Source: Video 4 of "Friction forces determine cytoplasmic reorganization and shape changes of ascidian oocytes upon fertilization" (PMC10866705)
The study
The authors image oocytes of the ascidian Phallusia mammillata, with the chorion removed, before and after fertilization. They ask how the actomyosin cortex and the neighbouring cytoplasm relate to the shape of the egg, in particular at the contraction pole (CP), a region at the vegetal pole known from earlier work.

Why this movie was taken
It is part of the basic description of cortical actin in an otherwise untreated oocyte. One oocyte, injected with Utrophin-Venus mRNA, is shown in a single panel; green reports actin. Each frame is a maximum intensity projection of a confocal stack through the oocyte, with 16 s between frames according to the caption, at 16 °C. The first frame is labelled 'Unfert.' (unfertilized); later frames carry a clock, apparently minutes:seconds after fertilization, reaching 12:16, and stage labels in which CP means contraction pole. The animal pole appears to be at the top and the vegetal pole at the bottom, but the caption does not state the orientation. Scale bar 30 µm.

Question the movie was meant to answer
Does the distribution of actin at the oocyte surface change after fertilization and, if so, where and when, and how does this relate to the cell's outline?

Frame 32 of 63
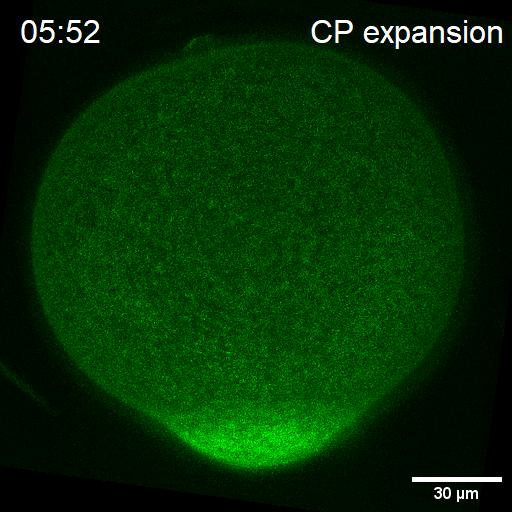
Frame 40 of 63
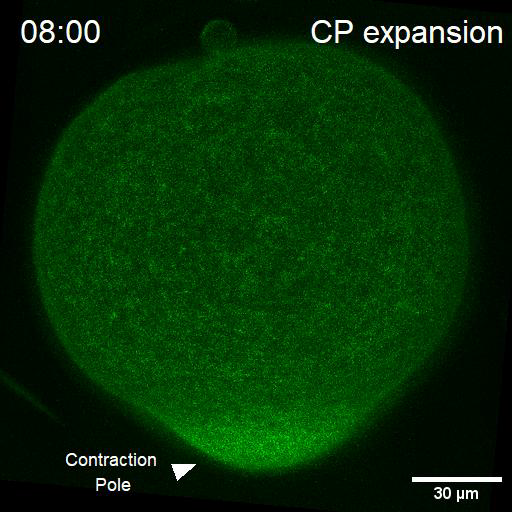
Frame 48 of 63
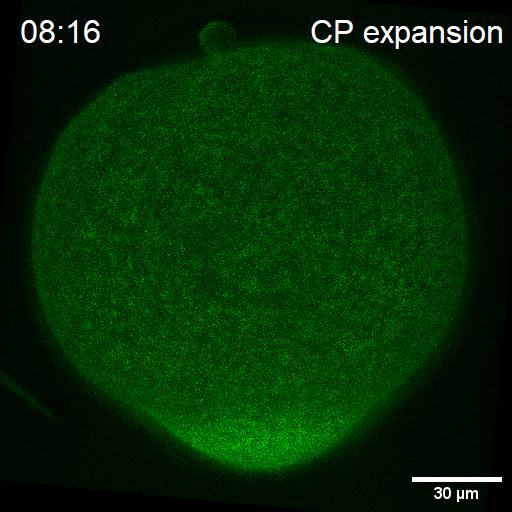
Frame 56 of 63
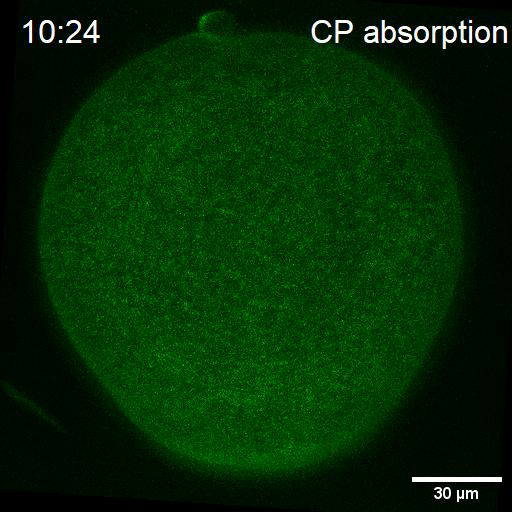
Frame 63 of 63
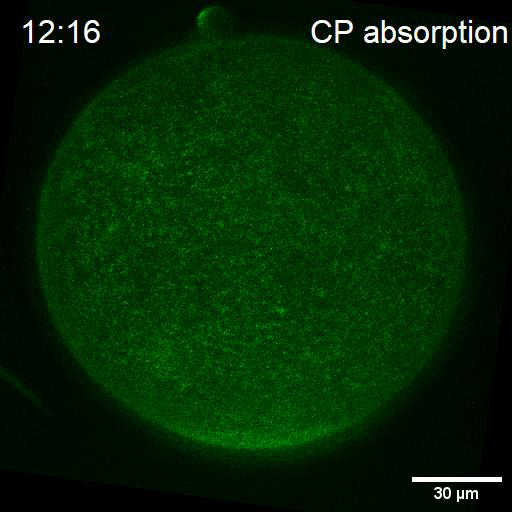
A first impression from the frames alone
A second actin-rich zone travels to the vegetal pole just before absorption ends. Seen: around 09:20 to 09:52 slightly stronger actin on the flanks is separated from the fading cap by a dimmer band. It then covers the vegetal end, peaks near 11:12, and leaves a thin crescent by 12:16 as the cell rounds. The earlier notes found little net slide of the fine pattern. Established: starfish oocytes show travelling surface contraction waves during meiosis (PMC5636809). Inference: this may be a meiotic wave of assembly and contraction, mechanistically different from the first wholesale cortical flow, that drives absorption. Contrast is weak and edge-on viewing sharpens the final crescent.

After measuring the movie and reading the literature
Actin briefly returns to the egg's pole
After the first actin cap of a fertilized sea-squirt egg has faded, a weaker band of actin gathers again at the same pole while the egg lengthens and rounds up, seen clearly in three of the four eggs examined; what causes it is untested.

After fertilization the Phallusia egg sweeps its cortical actin to the vegetal pole, where the contraction pole forms and is later absorbed. The first reader saw actin return there during absorption. That return is real in three of four fertilized eggs; its cause is untested.

In the main movie the cap fades from 104.6 to 68.1 by 10:08, recovers to 81.0 at 11:12 and fades again. Peaks arrive in order from about 30 to 10 um above the tip, between 10:40 and 11:28, on both halves. Higher up the rise is small and nearly simultaneous, so travel is shown only within the vegetal cap. A central section of a second untreated egg (Video 7) shows the same order between 10:24 and 11:44 and a further, less ordered pulse at 13:52, each with lengthening and rounding. A centrifuged egg (Video 9) shows a bright surround around a dim vegetal disc at 08:32 and a bright vegetal domain by 10:24-10:40, but its radial averages do not show a clean inward order. Video 3 is too saturated to do more than hint at it.

Whether this is a wave or a flow is open. In the one egg tested, fine texture shifts by zero to one pixel per frame, while the zone advances about twenty in projection; imposed shifts up to fifteen pixels were recovered. Yet a 25% rise could travel on flow of about four pixels per frame, correlations are low, and the paper's Fig. 2c has a weak vegetal-directed band near 12 min. Wave-like assembly is favoured only modestly.

The claim that the zone drives absorption is not supported for its arrival at the pole: the tip had flattened by 10:08, and arrival sharpened it again. The earlier flank rise coincides with flattening, so that stage could contribute. The centrifuged egg lacks a normal contraction pole but has a labelled pseudo-CP, so it does not settle this.

The starfish wave is the nearest mechanism read, but it runs vegetal to animal. Repetitive calcium waves in ascidian meiosis are known from a title cited in a check and are a natural candidate trigger, by inference only.

The passages read do not discuss the event. Averaged plots carry an unremarked vegetal bump near 13 min, and the still frames skip the interval. Figs. 1 and 3 were not opened. Actin and calcium imaged together every few seconds, with bleached marks, would decide trigger and mode.

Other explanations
1. Advective flow, a weaker repeat of the first: about 0.35. For: Fig. 2c and the small speed needed. Against: texture 0-1 px per frame, partly animalward. 2. Edge-on or projection effect for the whole event: about 0.05. Against: central section, the cap brightens while the tip sharpens. It probably contributes to the last crescent and perhaps to the small global rise. 3. Focus, bleaching or display scaling: <0.03; animal side 63.0 to 60.6 while the ring rises and falls. As triggers, all untested: calcium-pacemaker pulses (about 0.4; for: recurrence in 1 egg, known repetitive meiotic calcium waves cited; against: no calcium data here); a single starfish-type Cdk1 wave (about 0.15; for: polar body emission in the same minutes, Video 7 near 09:04; against: opposite direction, a check, and recurrence).

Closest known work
Nearest opened: PMC5636809, starfish surface contraction wave from a Cdk1 gradient and RhoA/myosin. Same: travelling cortical band with shape change in meiosis. Differs: runs vegetal to animal. Left as new: in this ascidian, a late actin return to the vegetal pole after the first cap fades, with possible recurrence. PMC8884010 (opened): fixed Ciona eggs keep vegetal F-actin to 30 min; no fading and return in passages read. PMC7760350 (opened): ascidian polar bodies; cites McDougall & Sardet 1995 on repetitive meiotic calcium waves. PMC9206115, PMC4905281 (openings only): Rho/F-actin waves in frog and starfish. Classical ascidian calcium and contraction papers were not retrievable, and may already describe the contractions.

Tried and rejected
Travel from the equator: rejected, near-simultaneous rise above 33 um. Inward order in Video 9 by radial average around a pole centre placed by eye: not clean. The surround does brighten as the centre falls (08:00-08:32), but the very centre begins rising by 09:04-09:20, before the 60-120 px annuli, and at 10:08 most of the area rises together. The second pulse in Video 7 is ordered only from 12 to 0 degrees and starts from a partial fade. Video 3: actin saturated, pole changes only ~101 to 108; myosin segmentation failed. Flow frames 51-53 gave up to 5 px animalward median shifts, confounded by shape change. Literature searches found no description: a weak negative.

